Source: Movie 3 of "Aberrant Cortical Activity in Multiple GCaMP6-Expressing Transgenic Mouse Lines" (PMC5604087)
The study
The authors compare cortical activity across transgenic mouse lines expressing GCaMP6 calcium sensors, using electrical recordings and imaging in awake mice.

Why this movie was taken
It is one of three example widefield movies from mice of different genotypes. This mouse is Slc17a7-Cre;Ai95, expressing GCaMP6f (brighter when calcium rises) in excitatory neurons. The dorsal brain surface is imaged through the intact, cleared skull of an awake mouse. Panel A: fluorescence change (df/f) in false colour, black at zero, red to yellow for increases, blue to cyan for decreases, scale -0.1 to 0.1; four coloured dots mark sampled pixels. Panel B: top, velocity of a rubber wheel under the forepaws; below, df/f at the four pixels in matching colours, from 15 s before to 15 s after the current frame (dashed line). Any red points on traces would mark detected events. Panel C: two greyscale videos of the mouse, including an eye close-up. Imaging was at 35 Hz; playback is half real time. No spatial scale or absolute clock is given.

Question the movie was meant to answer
What does cortical activity look like over space and time in a mouse of this genotype, alongside its behaviour?

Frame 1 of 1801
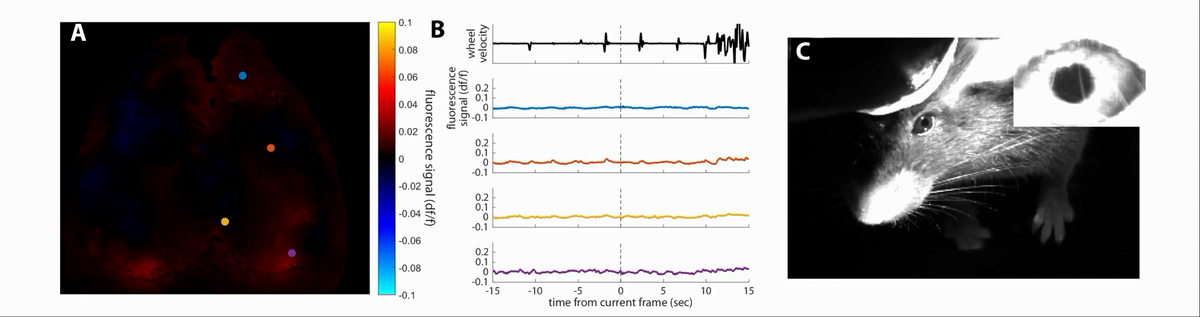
The excitatory neurons of the dorsal cortex report their own activity here. Slc17a7 encodes the vesicular glutamate transporter VGLUT1, so this Cre line targets most cortical glutamatergic cells. When they spike, calcium enters through voltage-gated channels and GCaMP6f brightens, then dims within a few hundred milliseconds as calcium is cleared. Through intact skull, each pixel pools many cell bodies, dendrites and axons, mostly superficial, and blood-volume changes can also alter it. The sampled sites probably lie in frontal, somatosensory, retrosplenial and visual cortex. In other work, some GCaMP6 lines showed brief, large, epileptiform-like events, so this recording asks whether this genotype's cortex stays within ordinary, behaviour-linked activity.

At the moment the cortex is near baseline in an awake, mostly still mouse. Posterior, probably visual, areas of both hemispheres are slightly elevated and lateral patches slightly depressed, a pattern suggesting weak regional fluctuations rather than a synchronous discharge. All four traces vary by only a few percent, with no detected events marked in the 30 s window. The forepaws give the wheel only brief twitches, but vigorous movement begins about 10 s ahead, where the somatosensory-site trace rises modestly, perhaps through motor, sensory or arousal-related input.

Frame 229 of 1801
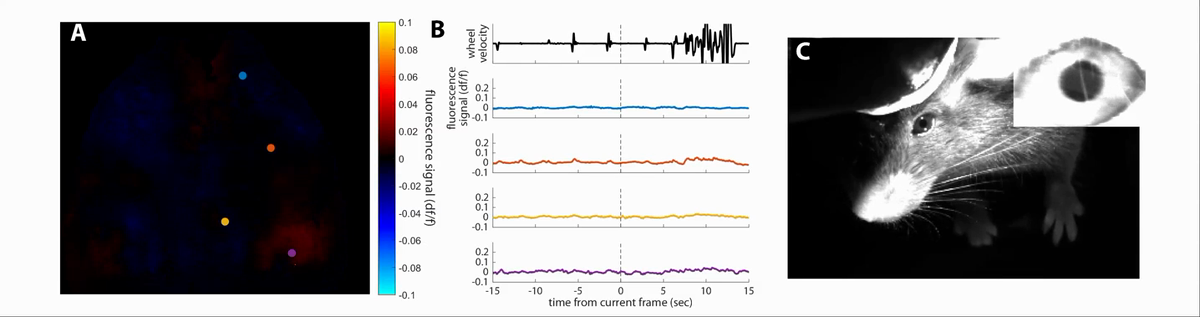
The excitatory network passes through weak, rapidly changing states over nearly 4 s (from the trace shift). A mild rise of about 1% spreads across both hemispheres while the wheel is still, so overt forepaw movement is not required, although the snout shifts slightly. Later a patchier rise to nearly 2% covers central sensorimotor regions of both hemispheres as the wheel twitches, while one posterolateral area stays depressed. The snout and whiskers move before the wheel, so facial movement as well as forelimb commands and feedback could contribute.

The pupil then widens by about a third over a second or so and shrinks again by the end. In other work, such brief dilations follow noradrenergic activity in cortex (PMC5105162), so an arousal signal probably accompanies this twitch.

About 0.6 s after the sensorimotor rise most of the cortex is slightly below baseline, probably through reduced firing and calcium clearance, with increased blood volume absorbing light as an alternative. Now posterolateral, probably visual, cortex is elevated, more strongly in the sampled hemisphere, so areas can also vary separately. No detected events are marked, and vigorous wheel movement is still about 6 s ahead.

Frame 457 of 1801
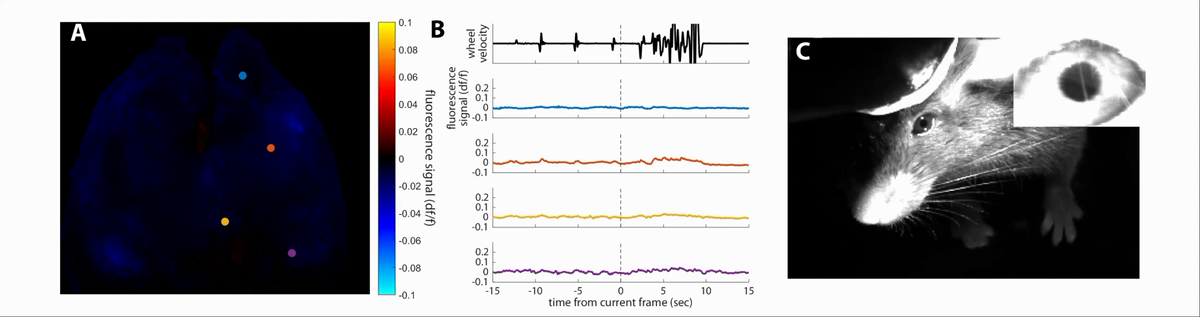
The excitatory network keeps moving between weak active and quiet states over nearly 4 s (from the trace shift). Posterior areas first split by hemisphere: medial patches rise, most on the unsampled side, while probable visual cortex on the sampled side, elevated before, falls about 2% below baseline. A broad rise of about 1% then covers frontal and sensorimotor cortex although the wheel is still. It gives way to a strong bilateral dip of 2-3% confined mainly to posterior, probably visual, cortex, while frontal and sensorimotor areas only return to baseline.

As the wheel next twitches, central sensorimotor areas of both hemispheres brighten by 1-2% while posterolateral patches stay low. This second coincidence strengthens the link to forelimb commands, sensory feedback or arousal. The earlier rise without wheel movement is accompanied by small snout movements, so it may reflect facial movement rather than purely spontaneous network activity.

Within about a second nearly the whole cortex is slightly below baseline. Such fast reversals fit falling spiking and calcium clearance better than slower blood-volume changes, which may still contribute. The pupil widens by about 15% after the twitch, a small arousal response. No detected events are marked.

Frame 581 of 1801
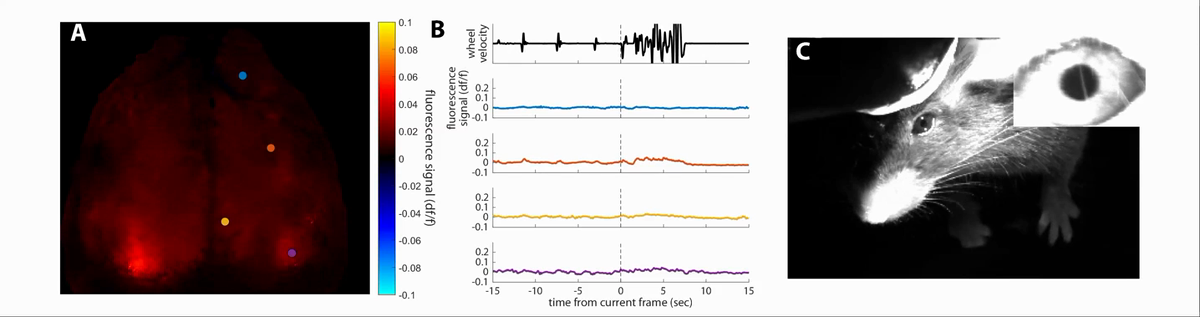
The excitatory network turns from its quiet state into a cortex-wide active state over about 2 s (from the trace shift), as the first wheel movements of the vigorous bout begin. The dip persists for over half a second. Then a frontal patch flares for about 0.2 s, nearly 3% on the unsampled side and weaker opposite it, while posterior cortex stays low. Broad frontal activation follows and spreads into sensorimotor and posterolateral cortex, leading the wheel by about 0.8 s. Part of the sampled hemisphere's posterior cortex lags and joins only at movement onset.

The lead argues against wheel-driven sensory feedback as the initial cause. The snout and whiskers begin to move about half a second before the wheel, after the broad rise has started, so facial movement can sustain the rise but probably did not start it. The pupil, after narrowing, begins to widen in the last half second. In other work, noradrenergic and cholinergic axon activity rises before walking and precedes dilation (PMC5105162), so arousal or motor preparation is likely.

Now probable visual cortex is most active, especially on the unsampled side, at about 5% df/f. In other work, arousal and locomotion enhance visual-cortical activity. The graded, regionally staggered build-up, with no detected event marked, does not resemble an abrupt epileptiform discharge.

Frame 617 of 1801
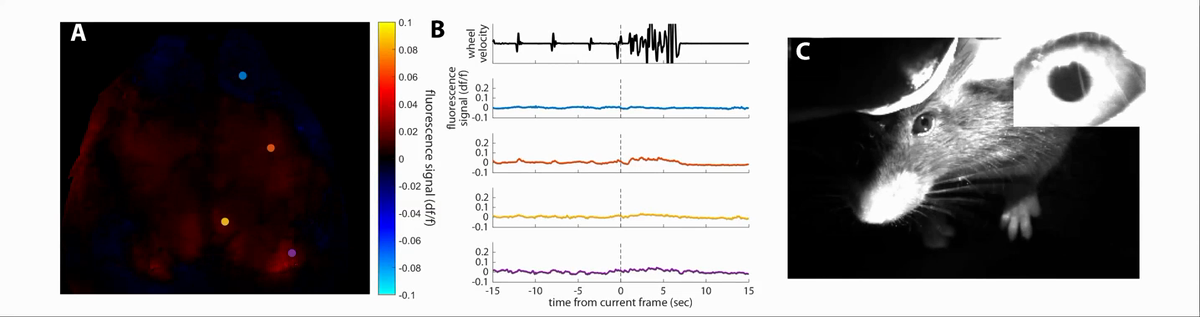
The excitatory network shifts its active focus forward as the forepaws move, then drops back within about 0.6 s (from the trace shift). The probable visual focus in the unsampled hemisphere weakens while sensorimotor cortex brightens on both sides to nearly 3% df/f, as the visible forepaw draws in and flexes, the whiskers sweep and the wheel jerks. Unlike the earlier rise that preceded movement, this one coincides with it, so motor output and touch or proprioceptive feedback are likely contributors, added to arousal drive. The pupil widens slightly, by under a tenth, consistent with rising arousal.

The signal then falls over about 0.3 s, leaving sensorimotor cortex near 1%, frontal cortex slightly below baseline and weak posterior activity near the sampled visual site. The wheel is still moving, now in the opposite direction, so the fall does not wait for movement to end. Its time course suits reduced firing followed by calcium clearance. Sharp lines appear at the midline during movement and vanish within one sampled step near its end, so brain displacement probably exaggerates the change there. No events are marked.

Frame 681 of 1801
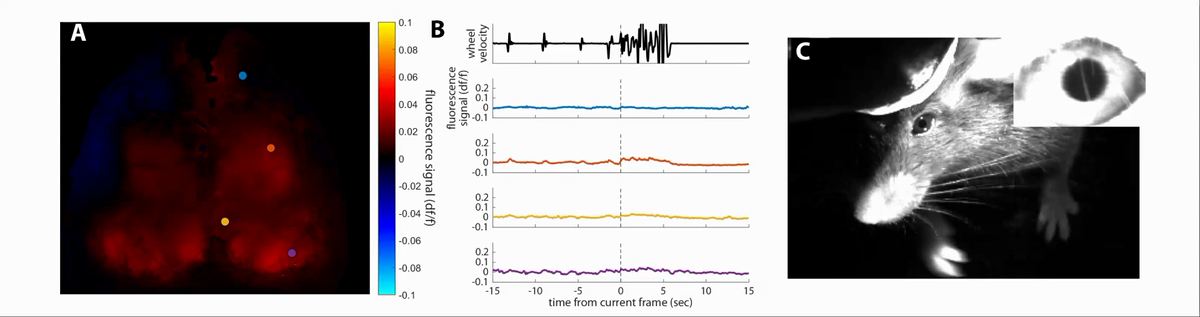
The excitatory network first falls quiet, then enters a broad active state as vigorous wheel movement begins, about 1.1 s later (from the trace shift). As the last wheel movement ends and the paws pause, frontal and sensorimotor cortex sink to about 1% below baseline. Posterior cortex of the sampled hemisphere, probably visual and adjoining medial areas, then rises alone, with a weaker medial counterpart across the midline. This local activity shrinks while the paws are still, so visual input or spontaneous activity is likelier than forepaw feedback. The pupil meanwhile widens by about a sixth, so arousal is rising while sensorimotor cortex is quiet; arousal alone does not activate it.

Within the last 0.2 s or so, sensorimotor and posterior areas brighten in both hemispheres as a forepaw swings forward and the whiskers spread. Little frontal or sensorimotor rise precedes this phase, so a preparatory cortex-wide rise does not accompany every movement. Motor output, paw and whisker feedback and arousal probably combine. Sharp midline features again suggest some brain-motion contribution, but the somatosensory trace stays raised for about 5 s, while movement continues. No events are marked.

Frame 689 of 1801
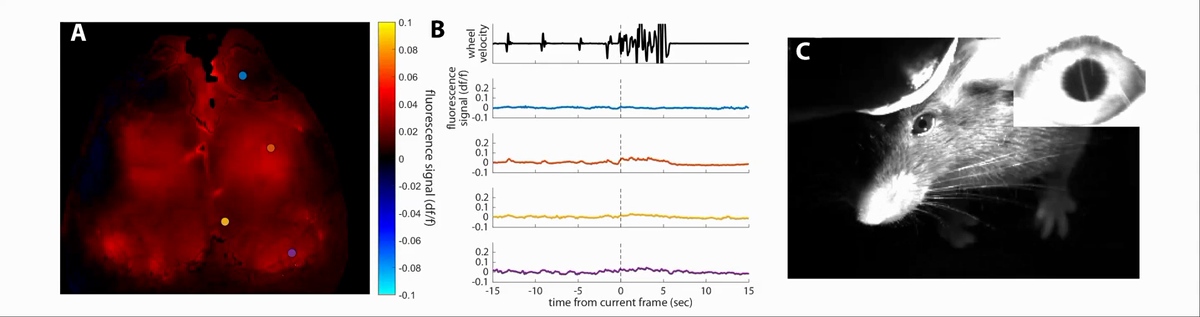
The excitatory network recruits sensorimotor cortex more strongly in both hemispheres over roughly 0.15 s (from the trace shift), as the vigorous bout gets under way. These areas climb from about 1-2% to roughly 3-4% df/f, the sampled side ahead of the other, and overtake the posterior, probably visual, areas, while the sampled visual focus becomes less distinct. The forepaw that had reached forward is drawn back under the body and the whiskers shift, so motor output and returning touch and proprioceptive signals probably add to arousal drive. A rise this fast fits spiking-driven calcium entry and GCaMP6f kinetics better than slower blood-volume change.

The depressed lateral frontal patch in the unsampled hemisphere shrinks toward baseline, while the sampled frontal site barely changes, so recruitment remains regional. Sharpening midline and vessel-like edges show that brain motion inflates part of the gain, especially near the midline. The pupil does not clearly change over so short a time, and no events are marked.

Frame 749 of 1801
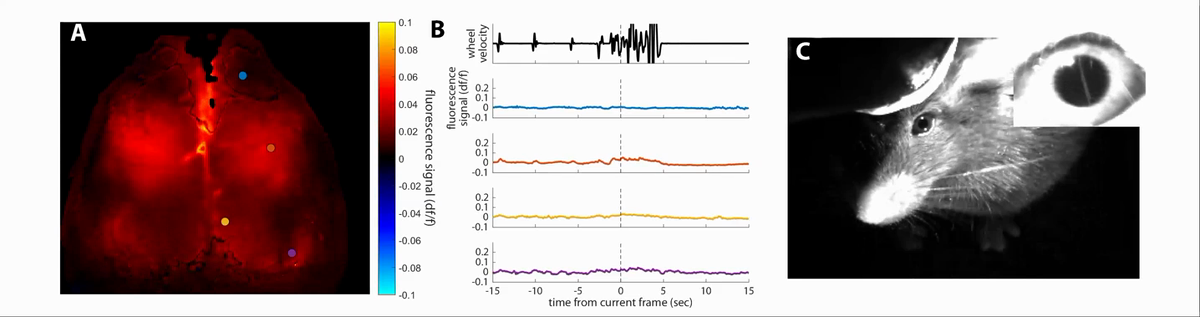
The excitatory network pulses rather than staying uniformly active: sensorimotor cortex peaks, subsides and peaks again within about 1 s (from the trace shift). The first peak is bilateral, but as a forepaw sweeps forward the sampled hemisphere dims sooner, leaving a lateral focus across the midline. Such asymmetry would suit unequal use of the paws, since each mainly engages opposite sensorimotor cortex, though the view does not establish which paw matches which hemisphere. The pupil widens by about a fifth throughout, so arousal is climbing, yet sensorimotor and probable visual cortex both dip on the way; arousal alone cannot explain the pulses.

When the paw is planted again, both sides fall to about 2.5% df/f, probably as firing drops and calcium clears. They then rebound together to roughly 4-5%, over a wider area in the unsampled hemisphere, as the body hunches and the paws are drawn under it, consistent with renewed motor output and somatosensory feedback. The midline, over the large venous sinus, reaches the highest values, so vessel displacement probably adds to this rebound. The sampled frontal site stays nearly flat and no events are marked, consistent with graded, movement-linked activity.

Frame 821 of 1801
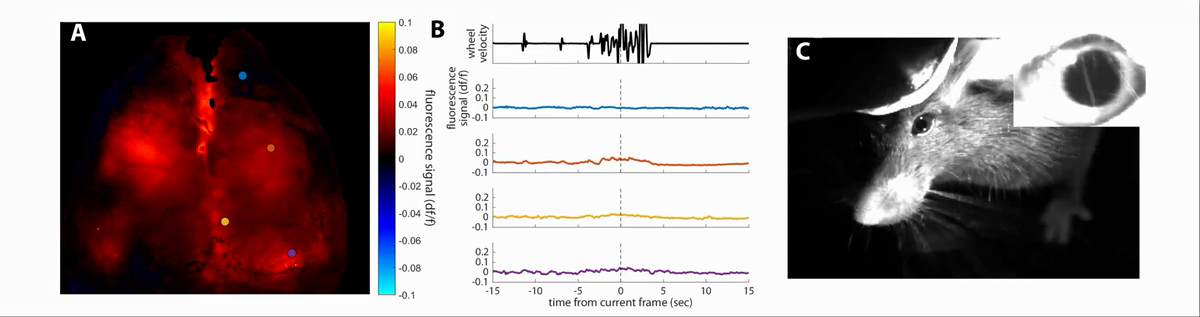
The excitatory network breaks from bilateral co-activation into a one-sided burst, then re-engages unevenly, over about 1.2 s (from the trace shift). Sensorimotor cortex is first active on both sides, briefly more in the sampled hemisphere, and the unsampled side dims slightly as the visible paw stretches down. Within about 0.1 s, a compact lateral focus there then jumps from about 5% to 7% df/f as the paws move beneath the body, while its mirror site, still raised, falls to about 3%. A limb or whisker representation receiving contralateral input or issuing a motor command is the likely source. Its smooth shape away from the midline makes brain motion an unlikely sole cause.

About 0.2 s later the focus is weaker and most cortex has dimmed, fitting a brief firing burst followed by calcium clearance. Both sides then rise again, the unsampled side more strongly, as a paw extends outward. Probable visual cortex now diverges: about 4% near the sampled site, but slightly below baseline at the opposite posterolateral edge. The pupil keeps widening, by about a tenth, so arousal is high, but a global arousal signal alone cannot produce these asymmetries. The sampled frontal area drifts back to baseline, and no events are marked.

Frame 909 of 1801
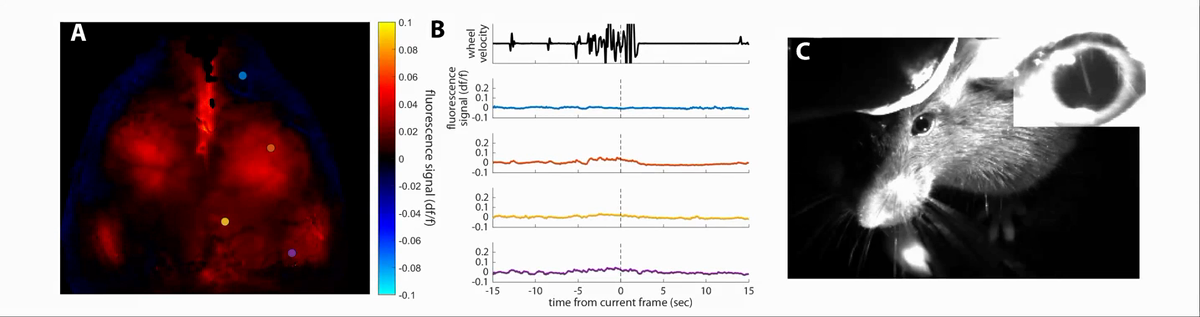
The excitatory network shifts its sensorimotor balance from the unsampled hemisphere to both, then slightly toward the sampled one, over about 1.5 s of continued wheel movement (from the trace shift). The unsampled focus first weakens, then both sides strengthen as the paws reach and withdraw, peaking together at roughly 4-5% df/f. The unsampled side then dims while activity around and behind the sampled somatosensory site stays strong. Now one paw reaches forward beneath the snout and the other is tucked back. Alternating limb use, with contralateral motor output and paw feedback, probably drives this exchange, though the view cannot assign paws to hemispheres.

Activity near the sampled visual site fades from nearly 4% to about 1%, and medial posterior cortex of the unsampled side returns to baseline. A compact posterolateral focus lights up in the unsampled hemisphere, reaching nearly 5%, and a counterpart follows on the sampled side; these may be higher visual or auditory areas. The lateral frontal margins sink below baseline, so the effect is not equal across cortex; reduced firing or increased blood absorption could explain that dip.

The pupil widens by another tenth or so. In other work, long dilations during walking accompany sustained cholinergic axon activity (PMC5105162), so sustained arousal probably underlies the local exchanges. No events are marked, and movement stops about 2 s ahead.

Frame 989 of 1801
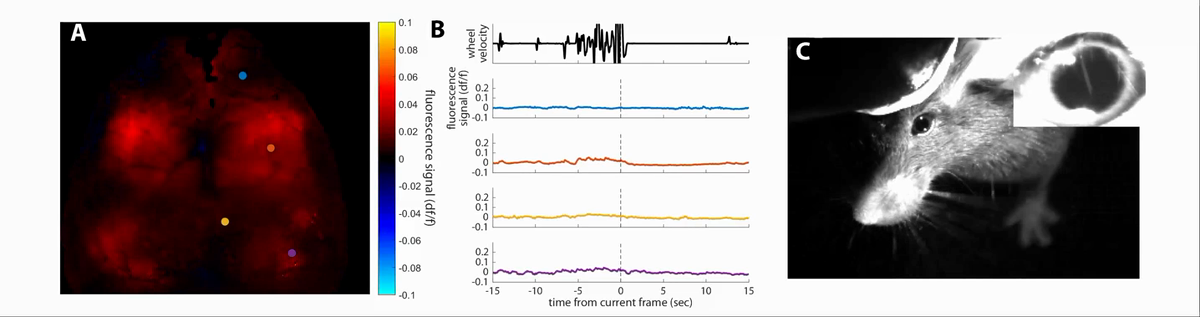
The excitatory network winds down its sensorimotor activity, then re-engages it in both hemispheres, over about 1.3 s (from the trace shift), as the bout nears its end. Both sensorimotor areas fade, the focus behind the sampled somatosensory site lasting longest, until by about 0.9 s only a diffuse signal of 1-2% remains. The paws still stretch and retract meanwhile, so limb movement alone does not set response size; load, contact or adaptation may matter. Arousal has not dropped either: the pupil stays near twice its resting diameter and still widens slightly.

A rise then reaches posterior areas, strongest near the sampled visual site at about 3.5%, amid sharp vessel-like edges that suggest brain motion. In the last 0.2 s or so, sensorimotor cortex climbs to over 4% df/f on both sides, now centred farther forward, as the visible paw extends with digits spread. A shift toward motor or other forelimb neurons is possible. The midline strip drops sharply at the same moment, supporting a mainly vascular or motion origin for its earlier brightness. No events are marked; wheel movement stops in under 1 s.

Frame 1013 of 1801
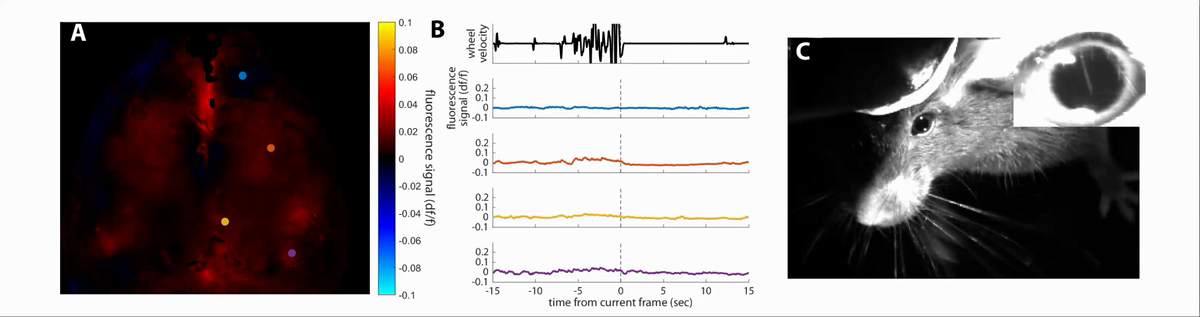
The excitatory network lets its last bilateral sensorimotor burst die away over about 0.4 s (from the trace shift) in the closing moments of the wheel bout. Sensorimotor cortex falls from roughly 4% to 1-2% df/f while the extended paw is withdrawn and then reappears farther back beside the body. The decay is in the range expected for calcium clearance and GCaMP6f dimming after firing drops. The sampled hemisphere's anterior focus fades first, and the unsampled side stays somewhat brighter until late, so the two sides do not disengage identically; unequal paw use is a possible reason.

The wheel is still moving and the pupil stays widely dilated, so the burst ends before movement stops or arousal subsides. The whiskers finish spread out, yet no strong new sensorimotor focus appears. The frontal midline brightens abruptly and stays bright with sharp edges as nearby cortex dims, so vessel or brain displacement is likelier than local firing. Cortex around the sampled frontal site dips slightly. The somatosensory trace falls below baseline ahead, perhaps through reduced firing or delayed blood-volume absorption. No events are marked.

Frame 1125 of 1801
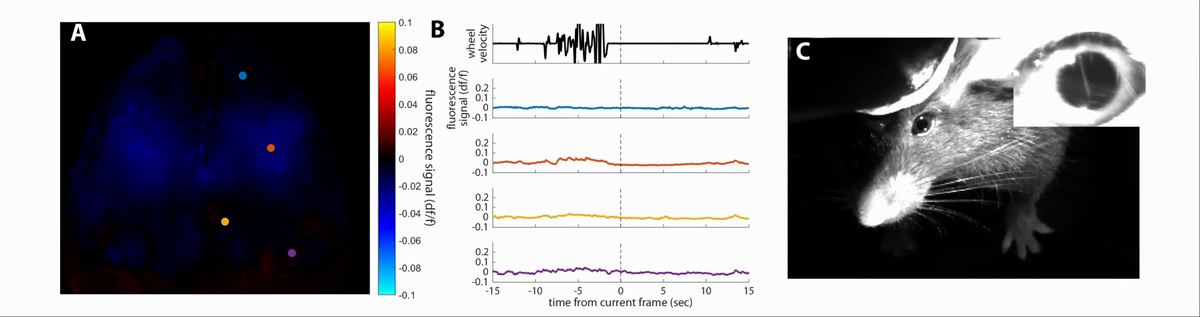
The excitatory network leaves its movement-linked state and settles into a quiet one over about 1.9 s (from the trace shift). Within roughly 0.3 s most cortex drops to or below baseline, as expected when firing falls and calcium clears. Frontal midline brightness disappears at the same time as the wheel stops and the visible paw is planted, supporting vessel or brain displacement as its source.

A slower second phase follows: both sensorimotor areas sink together to about -2% df/f, symmetrically, where the bout had raised them. This gradual dip continues after the fast decay should be over, so delayed blood-volume absorption probably contributes alongside reduced firing. The pupil peaks as the wheel stops and then starts to constrict, losing about a seventh of its diameter, so arousal is beginning to wane in the same second. The somatosensory trace stays slightly low for several seconds ahead.

Posterior cortex behaves separately. The sampled visual site first dips, medial posterior areas of both hemispheres rise weakly near 0.9 s, then activity appears around the visual site and fades. With the paws still, visual input or spontaneous activity is likelier than limb feedback. No events are marked.

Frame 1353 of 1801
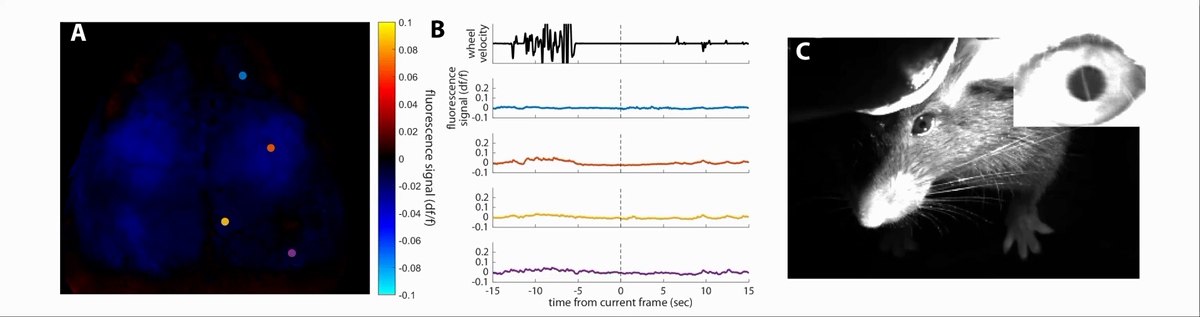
The excitatory network stays in its quiet state for nearly 4 s (from the trace shift), while the mouse's arousal falls. The pupil, widely dilated through the bout, shrinks by about 40%, most of it in the first 1.3 s, while the wheel stays still and the visible paw stays planted. In other work, noradrenergic axon activity falls quickly when walking stops, and cholinergic activity decays slowly in step with the pupil (PMC5105162). A light response is possible but would not explain the link to the bout's end.

Both sensorimotor areas deepen slightly, from about -2% to nearly -2.5% df/f. GCaMP6f decay after the bout should be finished by now, so sustained low firing or lingering blood-volume absorption probably maintains the dip, which this single signal cannot separate. The pupil's fast fall and the flat cortical dip do not share a time course, so arousal alone does not set its depth.

Posterior cortex keeps fluctuating on top of this. The sampled visual site is weakly raised, then dips, and the opposite posterolateral cortex sinks, partly recovers and sinks again, on sub-second to second scales, suggesting spontaneous or visual activity. Lateral frontal edges end slightly raised. No events are marked.

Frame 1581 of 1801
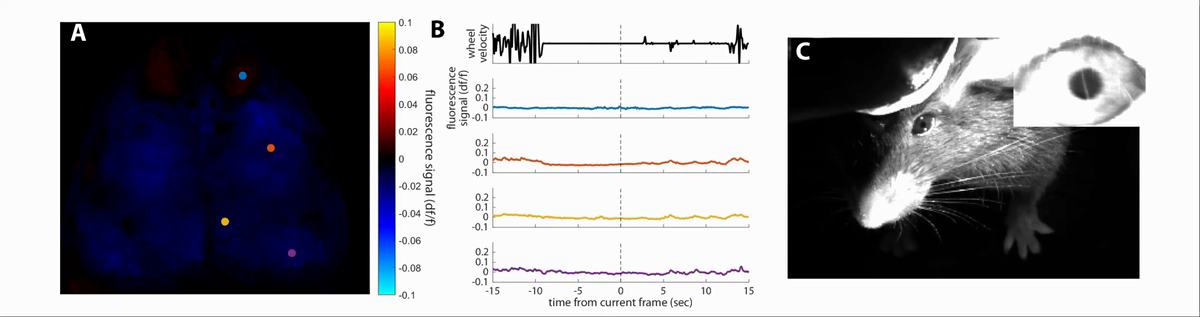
The excitatory network remains quiet for nearly 4 s more (from the trace shift), but its sensorimotor depression is slowly lifting. Both sensorimotor areas move from about -2.3% to roughly -1.7% df/f, while the wheel and the visible paw stay still. Recovery over seconds is too slow for GCaMP6f kinetics alone, so blood volume returning to normal or a gradual restoration of firing is probably responsible.

Posterior cortex breaks the calm twice. About 1.4 s in, medial posterior, probably retrosplenial, cortex of both hemispheres rises together to about 1%, soon joined by small posterolateral patches on both sides, and is gone within about half a second. The snout moves just beforehand with the paws still, so facial movement or a spontaneous event is likelier than limb feedback. Probable visual cortex of the unsampled hemisphere then dips, and about a second after the retrosplenial rise a narrow, elongated strip there climbs to about 1% while tissue on either side stays low, lasting some 0.4 s. Its one-sidedness contrasts with the bilateral event and suggests a small local or visually driven burst.

Both frontal poles end slightly raised. The pupil narrows by a further sixth or so, consistent with low arousal. No events are marked; the wheel next twitches in about 3 s.

